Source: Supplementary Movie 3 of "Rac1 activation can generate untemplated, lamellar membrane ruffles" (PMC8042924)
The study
The authors combine lattice light-sheet microscopy, which gives fast volumetric imaging, with a photoactivatable form of the small GTPase Rac1 (PA-Rac1), switched on by 445 nm light, to study membrane protrusions on the dorsal (upper) surface of living cells.

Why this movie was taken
It is part of the basic description of cells under photoactivation. Human retinal pigment epithelial (RPE1) cells transiently express mCherry-tagged PA-Rac1, so the fluorescence shows where PA-Rac1 is, including at the membrane. One panel, one channel, in a dark red to yellow-white colour scale, apparently brighter for more signal. The on-screen laser label should refer to the 445 nm activation laser, given as wide-field illumination independent of imaging; both the first and last frames read LASER OFF. The printed clock runs from 0.00 to 16:20, probably minutes and seconds (unit not stated). Scale bar 10 µm. The frame interval and any added drug are not stated.

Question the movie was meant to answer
How do the cell edge and the dorsal surface look and change over time in relation to the state of the activation laser?

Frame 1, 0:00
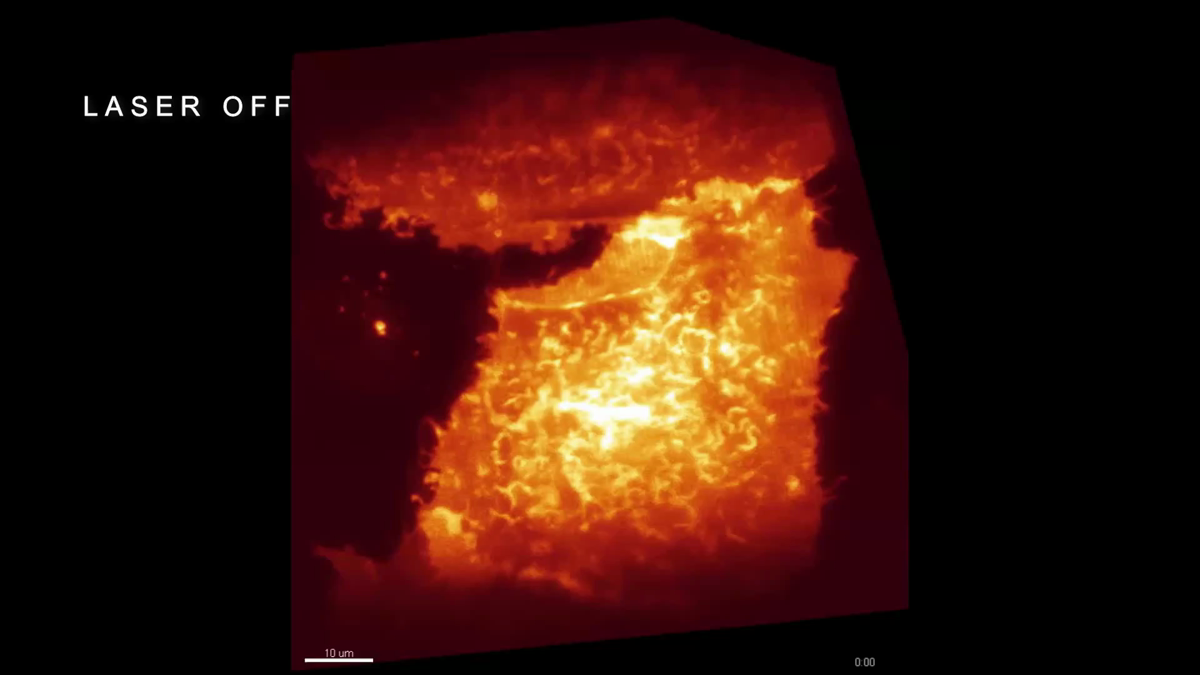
The main cell is an RPE1 epithelial cell adhering to its substrate, with a protrusion-rich dorsal membrane over its body and thin lamellae at its margins. A dimmer neighbour borders it, presumably expressing less PA-Rac1. In PA-Rac1, as known from other work, a LOV domain blocks Rac1's effector-binding site in the dark and blue light reversibly releases it (PMC4029798). Freed Rac1 can then drive branched actin assembly through WAVE and Arp2/3, pushing out lamellipodia and ruffles. The experiment asks how the edge and dorsal surface follow that switch. The mCherry reports where PA-Rac1 is and how much membrane is stacked there, not whether it is active.

With the laser off, the surface is already far from smooth: short, curved wisps and a few loops crowd the cell body. They are probably dorsal filopodia seen from above, mixed with small ruffles or folds; in another recording from this study, unlit RPE1 cells seen edge-on carry finger-like spikes on top. Endogenous Rac1 or dark leakage of the construct could sustain the ruffle-like ones. A smooth lamella, bounded inward by a thin bright line, extends toward the neighbour; the line could be a fold or an overlapping cell edge. Fine spikes on the opposite margin could be filopodia or retraction fibres. One frame cannot show which edges are moving, so this serves as the dark baseline.

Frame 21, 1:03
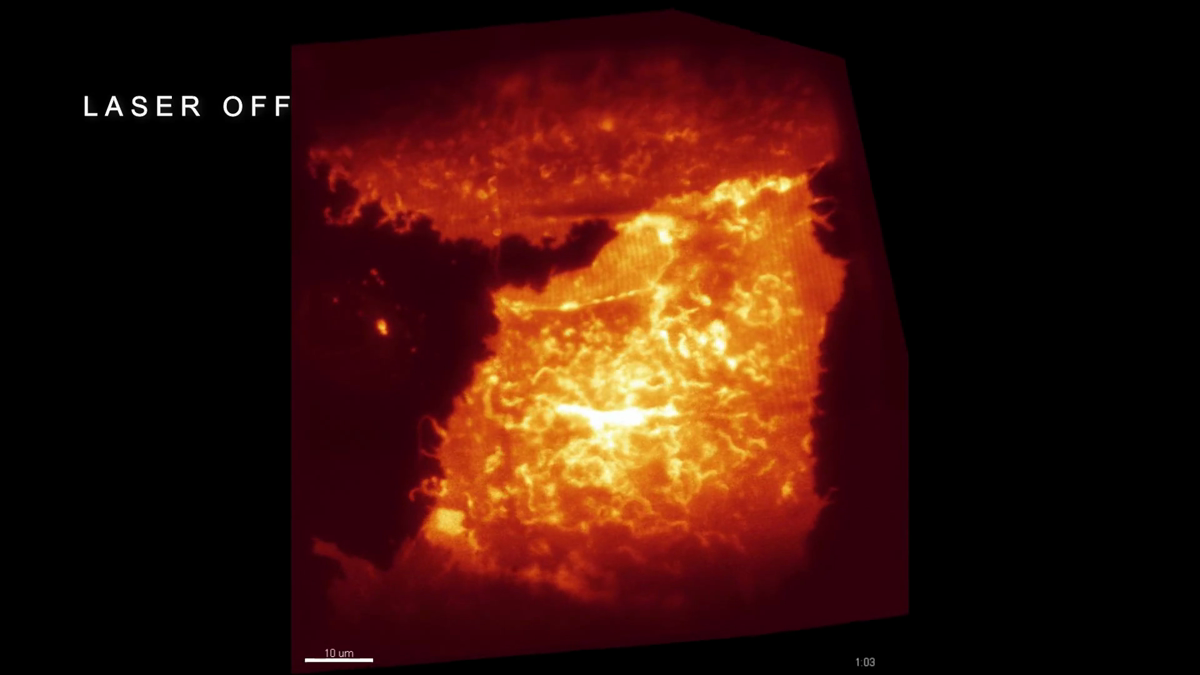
Even without activating light, the RPE1 cell keeps remodelling its dorsal membrane while most of its footprint stays put. Over this minute the curved wisps change shape and position, and toward the far side of the cell body some gather into brighter clumps and loops. Turnover this fast argues against static folds; it fits dorsal filopodia that bend, grow and collapse, or small ruffles doing the same, and a view from above cannot fully separate them. Endogenous Rac1 or dark leakage of PA-Rac1 could drive any ruffles.

The lamella facing the neighbour neither advances nor withdraws clearly, though the line bounding it becomes beaded. On the opposite side, a pointed lobe of the free flank blunts and its shoulder draws back by up to about 2 µm. Along the other free margin, several fine processes now stand out as curled hooks, more like flexible filopodia or loose retraction fibres than a spreading front. In the neighbour, a rounded patch shrinks into small spots, probably a collapsing fold. Dorsal motion alone therefore cannot be credited to the laser later.

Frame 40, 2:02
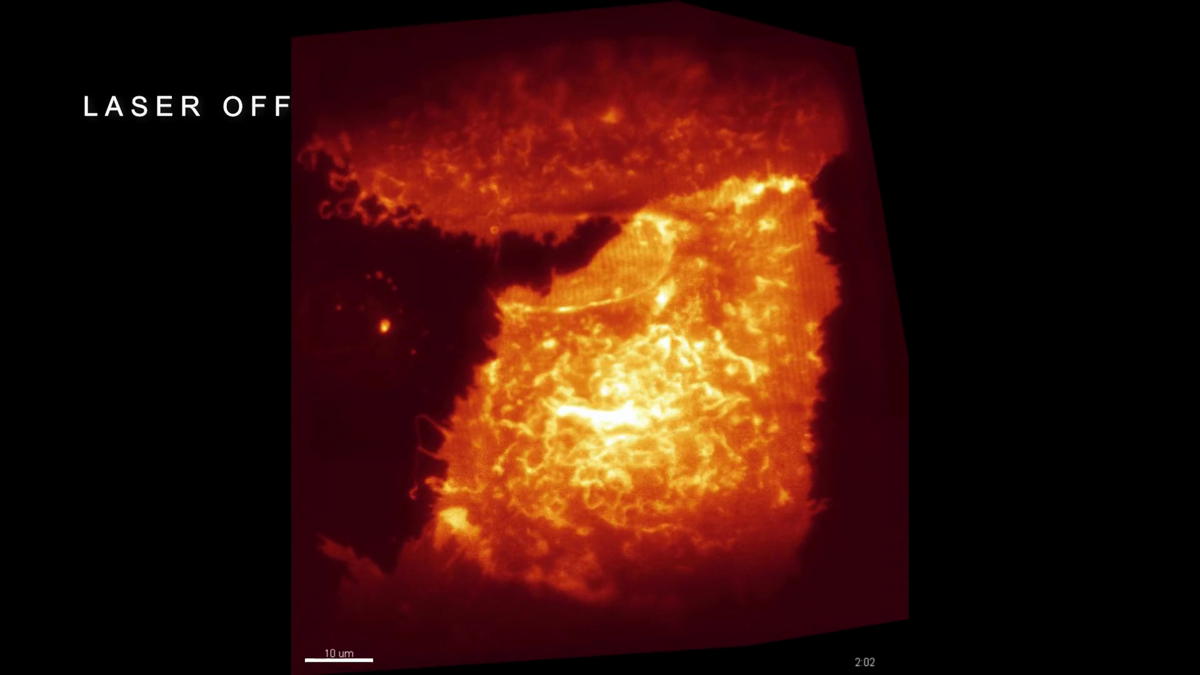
With the laser still off, the RPE1 cell keeps turning over its short dorsal protrusions. The ring of folds near the free flank opens into arcs and breaks into short scraps within about half a minute, leaving smoother membrane. No vesicle is visibly left behind, so collapse fits better than closure into a macropinosome. The clumps beside it draw out into long ridges nearer the cell centre, probably as old actin networks disassemble and new ones form, perhaps with some inward flow.

The line bounding the smooth lamella is now a nearly continuous arc, a lasting fold or overlap that the wisps do not cross, and a compact bright fold gathers just inward of it by about 1:50. At the free flank, the broad lobe draws back slightly, by about half a micrometre, and becomes finely notched, while some nearby spikes shorten. Across the cell, fine processes straighten or open into a loop, and the neighbour's ragged margin curls into small rings. Baseline edge activity is therefore local and mixed, with no coordinated spreading.

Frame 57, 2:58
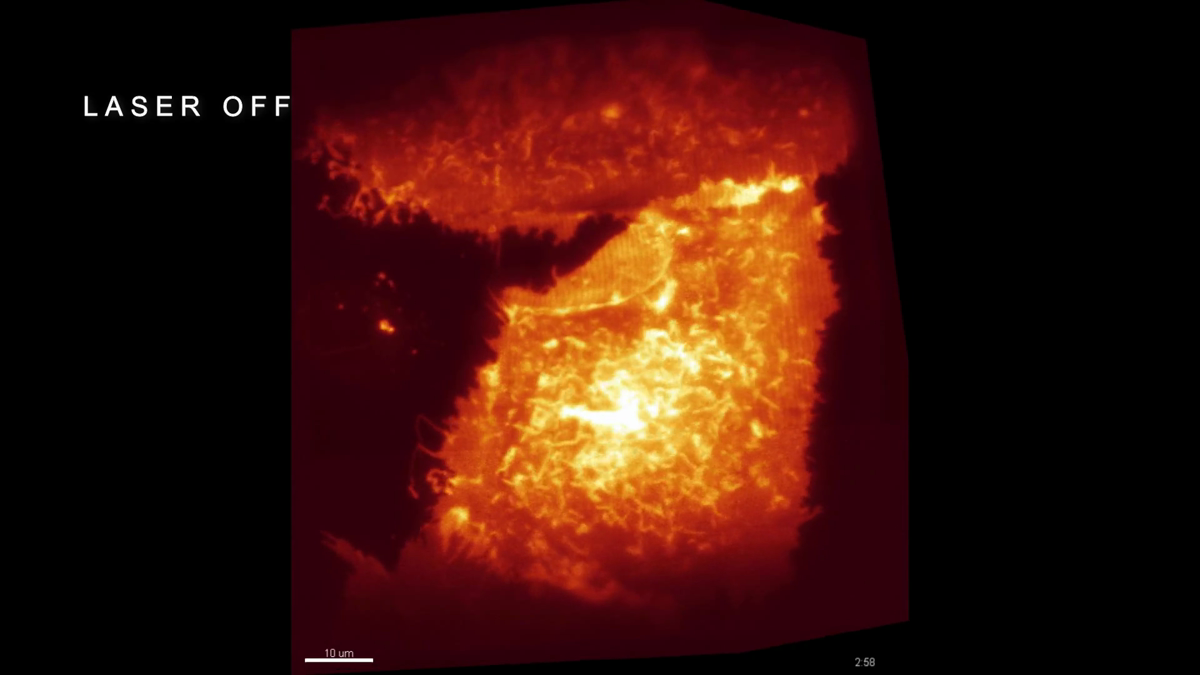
With the laser still off, the RPE1 cell keeps recycling its short dorsal protrusions. The long ridges that had drawn out toward the free flank fragment over the minute into short, curved wisps, so individual protrusions seem to last about a minute or less. That fits actin-supported filopodia or small ruffles that disassemble and are rebuilt nearby rather than one persistent front. A bright patch at the cell's lower corner also shrinks to a small spot, probably another fold flattening. By contrast, the brightest bar at the cell centre persists while wisps around it change. It may be a deep fold or a perinuclear membrane pool rather than a short-lived ruffle.

At the contact with the neighbour, the bright border thickens slightly and puts up a fine spike, while a small bright spot appears and stays beside the smooth lamella. These suggest local membrane folding or overlap at the junction. The lamella's bounding arc barely moves, but the lobe on the free flank draws back by up to another micrometre, so dorsal turnover is still uncoupled from spreading.

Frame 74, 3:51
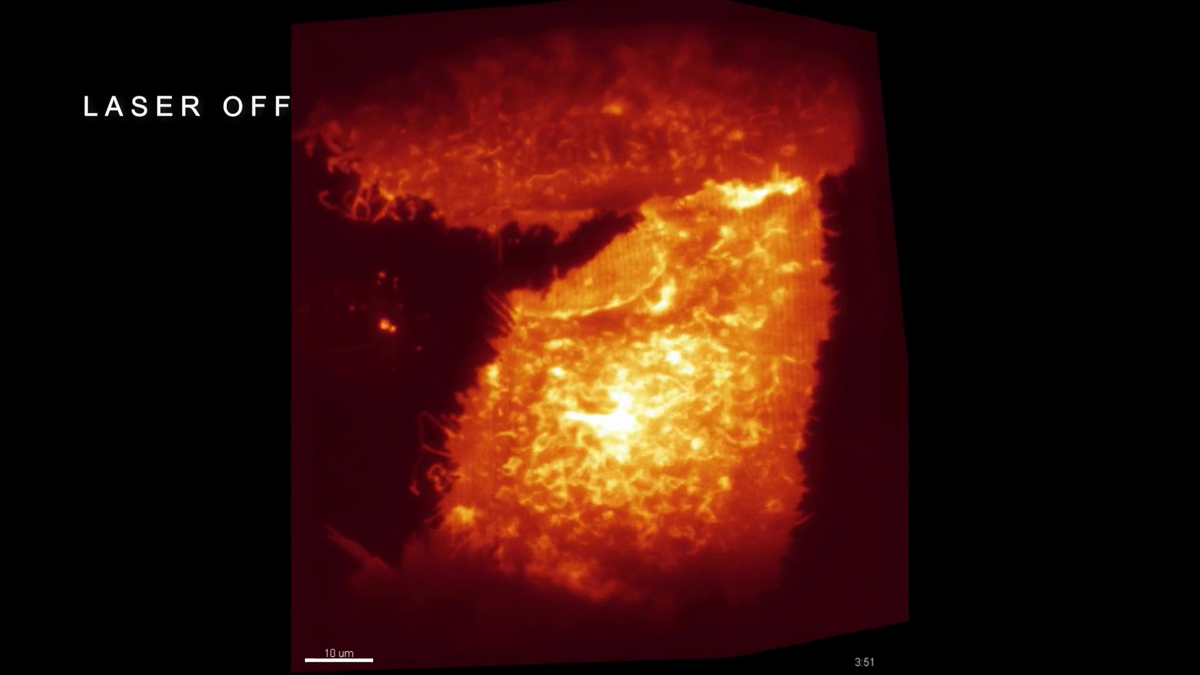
With the laser still off, the RPE1 cell keeps cycling its dorsal protrusions, and one gives a clearer lifetime. A bright, straight ridge rises on the lamella-facing side of the cell body, stands out for 10–20 seconds, then breaks up by 3:51. That is probably a small actin-supported sheet rising and falling back. The central bar outlasts it but becomes shorter and more irregular, so it is long-lived rather than static.

At the corner where the lamella meets the free margin, short spikes become a clear set of parallel fibres. The membrane between them may have drawn back slightly, leaving retraction fibres; growing filopodia could look similar, and the slowly tilting view makes such a small edge shift uncertain. Farther along this margin, the fine loop outside the cell becomes more angular but persists beside a small curled ring, while the neighbour's ragged edge resolves into longer, curled processes. On the free flank, the lobe has lost most of its outward bulge, drawing back by up to about another micrometre. The lamella's bounding arc and the bright junction persist, so the dark baseline shows no coordinated spreading and some slow local withdrawal.

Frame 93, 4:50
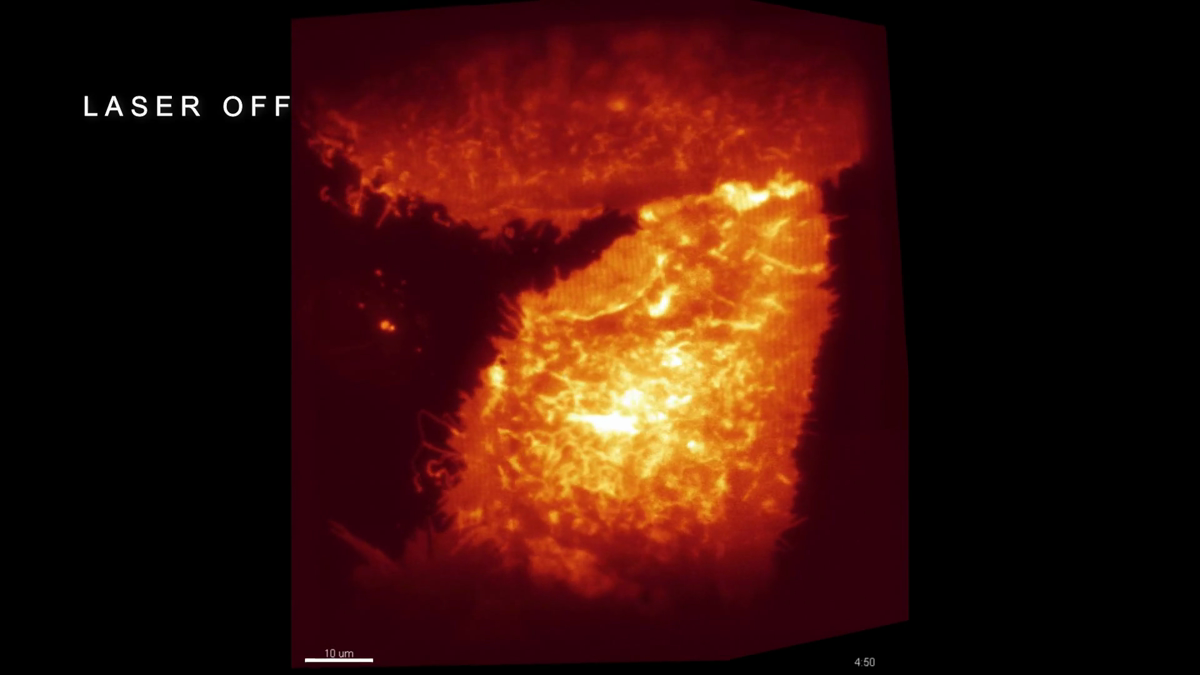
With the laser still off, the RPE1 cell keeps rebuilding its dorsal folds, and two longer, straighter ridges now form among the short wisps. One sharpens near the free flank over the last half-minute and reaches almost to the margin; the other lies inward of the smooth lamella. They could be actin-supported ruffles lengthening sideways or membrane pulled into taut folds, which the PA-Rac1 signal alone cannot distinguish. The central bar lengthens and straightens again as bright patches beside it separate, so its earlier shortening was a fluctuation, consistent with a lasting fold or membrane pool.

A bright spot on the margin opposite the free flank becomes more compact, while the patch at the lower corner shrinks, so local folding and flattening occur together. Fine hooks and loops beside that margin persist but change shape, suggesting flexible filopodia or retraction fibres. The lamella's arc and the neighbour contact hold, and no margin advances clearly: dorsal activity remains uncoupled from spreading.

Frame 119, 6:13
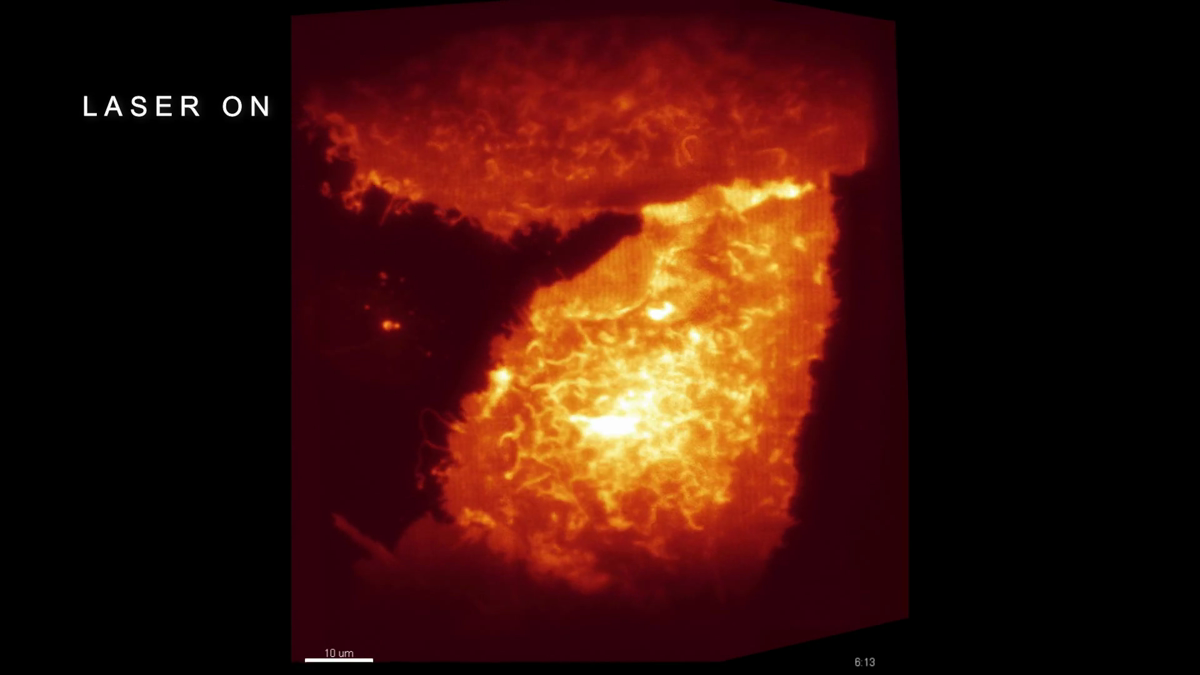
The activation laser comes on at 5:43, and within about ten seconds the RPE1 cell begins to change its surface, followed by its edge. By 6:13 the short dorsal wisps give way to longer, curved, interlinked ridges across the cell body, and the surface carries visibly fewer separate folds. If the wisps are largely filopodia, this is a shift from finger-like to sheet-like protrusion, as another recording from this study also shows in RPE1 cells. The dimmer neighbour raises arcs and loops too, so even its lower PA-Rac1 level may be enough to respond. At the margins, many spikes along the free flank shorten into a smoother edge, those beside the smooth lamella begin to be filled in, and a rounded lobe fills in at the lower corner. Membrane probably advances between the spikes as uncaged Rac1 drives WAVE–Arp2/3 branched actin, although net spreading is still small.

Both cells also brighten by a few per cent in one step at light-on, too fast and uniform to be PA-Rac1 moving, so it is probably activation light reaching the camera.

The two long ridges seen at 4:50 had largely broken up before the light, so their loss belongs to baseline turnover. The lamella's bounding arc fades only after activation, perhaps as that fold flattens, while the central bar persists. The timing and the response in both cells favour photoactivation, but this movie has no light-insensitive control.

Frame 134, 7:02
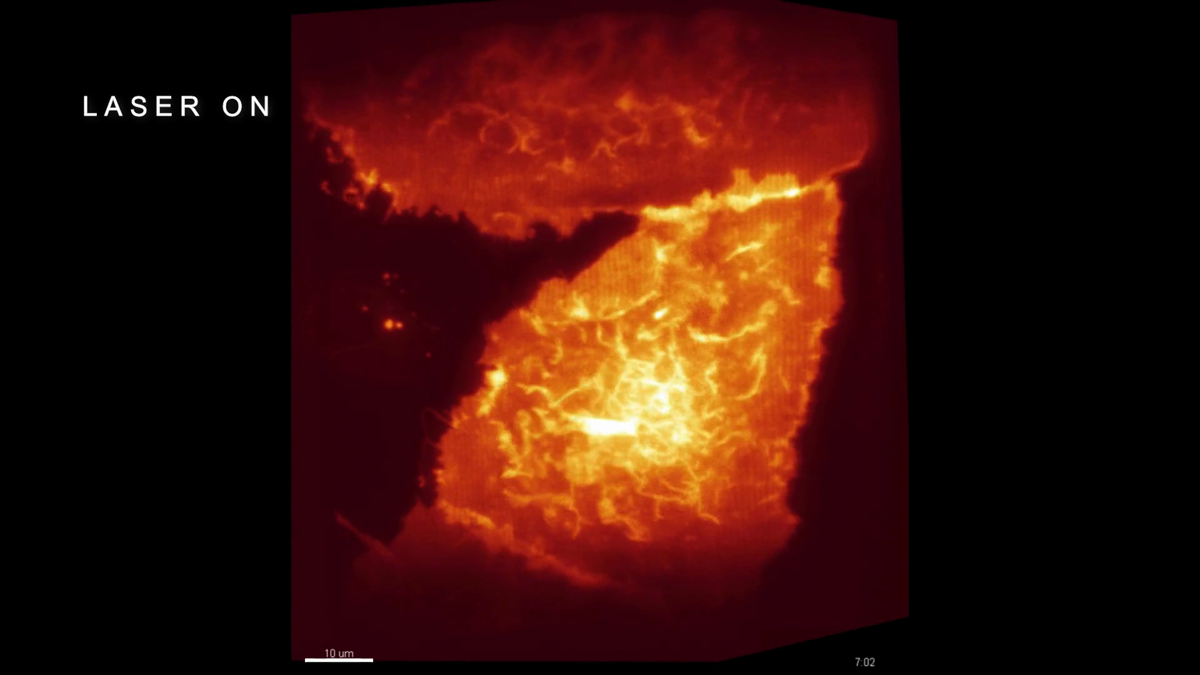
With activation sustained, the RPE1 cell shifts from many short dorsal protrusions to fewer, longer ridges while its margins move outward. From about 6:39, long curved ridges stand apart on smoother membrane, and by 7:02 the densest folding is concentrated beside the central bar, which persists. Sustained Rac1 activity probably lets branched actin networks extend and merge sideways into sheet-like ruffles. Spreading might also draw membrane out of small folds, but this signal cannot show membrane transfer or tension.

The largest advance is at the corner beside the smooth lamella, where a broad, smooth lobe fills the spaces between the former spikes and pushes out by about 3 µm in 50 seconds; this is the clearest lamellipodium-like spreading so far. Farther along the same margin the edge gains only about 1 µm, closing on the fine loop outside it, and the free flank bulges by a similar amount. At the junction, the bright border pushes up a ragged lobe, perhaps a ruffle overlapping the neighbour. The neighbour's short wisps also give way to longer arcs and loops, strengthening the case for a shared light response. The lamella's lower bounding line is distinct again, so its earlier fading was not a lasting loss of that fold.

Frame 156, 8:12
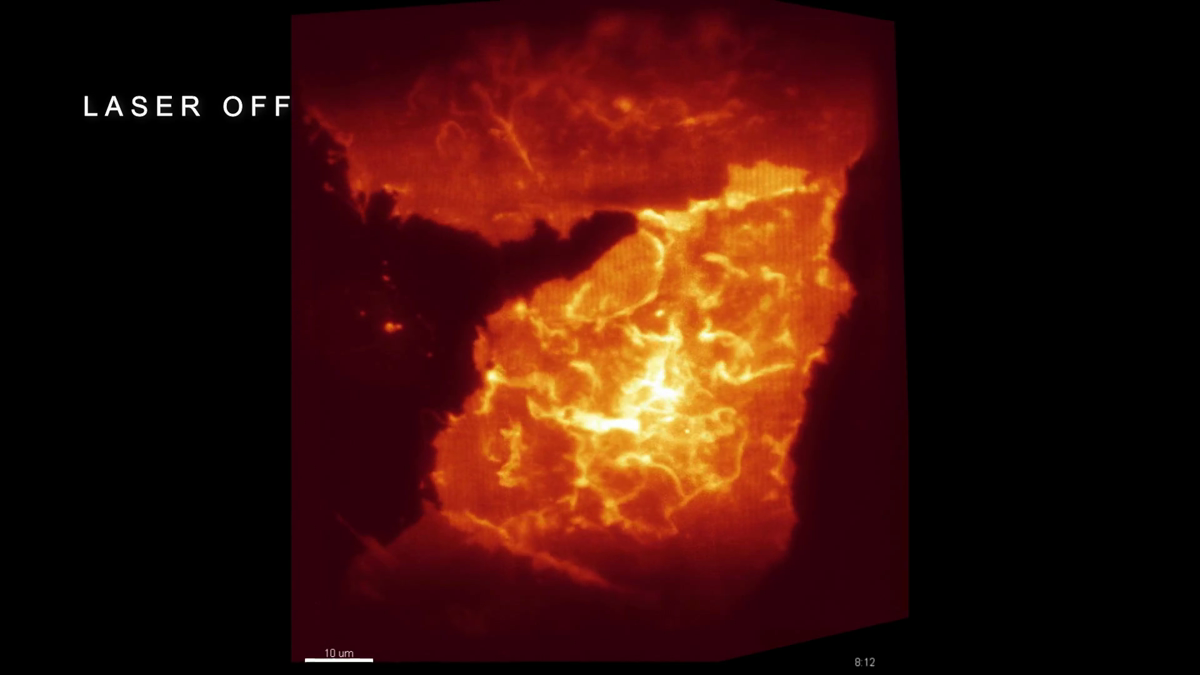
The laser label turns off at 7:25, but the RPE1 cell keeps spreading and remodelling over the following 47 seconds. PA-Rac1 needs time to return to its caged state, and actin networks already built also need time to turn over, so some lag is expected. However, the small brightness step that came with activation has not reversed, so the cells may still be receiving activation light; the label alone should not be taken as proof of darkness.

Part of the free flank bulges outward by a further 1–1.5 µm since 7:02, while the membrane beside it stays put or draws back slightly. The lobe at the corner beside the smooth lamella keeps advancing by a similar distance. At the junction, the ragged lobe fills into a broad, smooth sheet that seems to overlap the neighbour, which supports a lamellipodium-like extension more than an upright ruffle. The smooth lamella's bounding arc also becomes nearly continuous again.

On the dorsal surface, short protrusions keep giving way to long, linked ridges enclosing smooth patches. A straight ridge joins the central bar to the margin by 7:58, then breaks by 8:12, so even these larger folds turn over quickly. The neighbour raises a long, branched ridge of its own. Recovery to baseline is not yet visible.

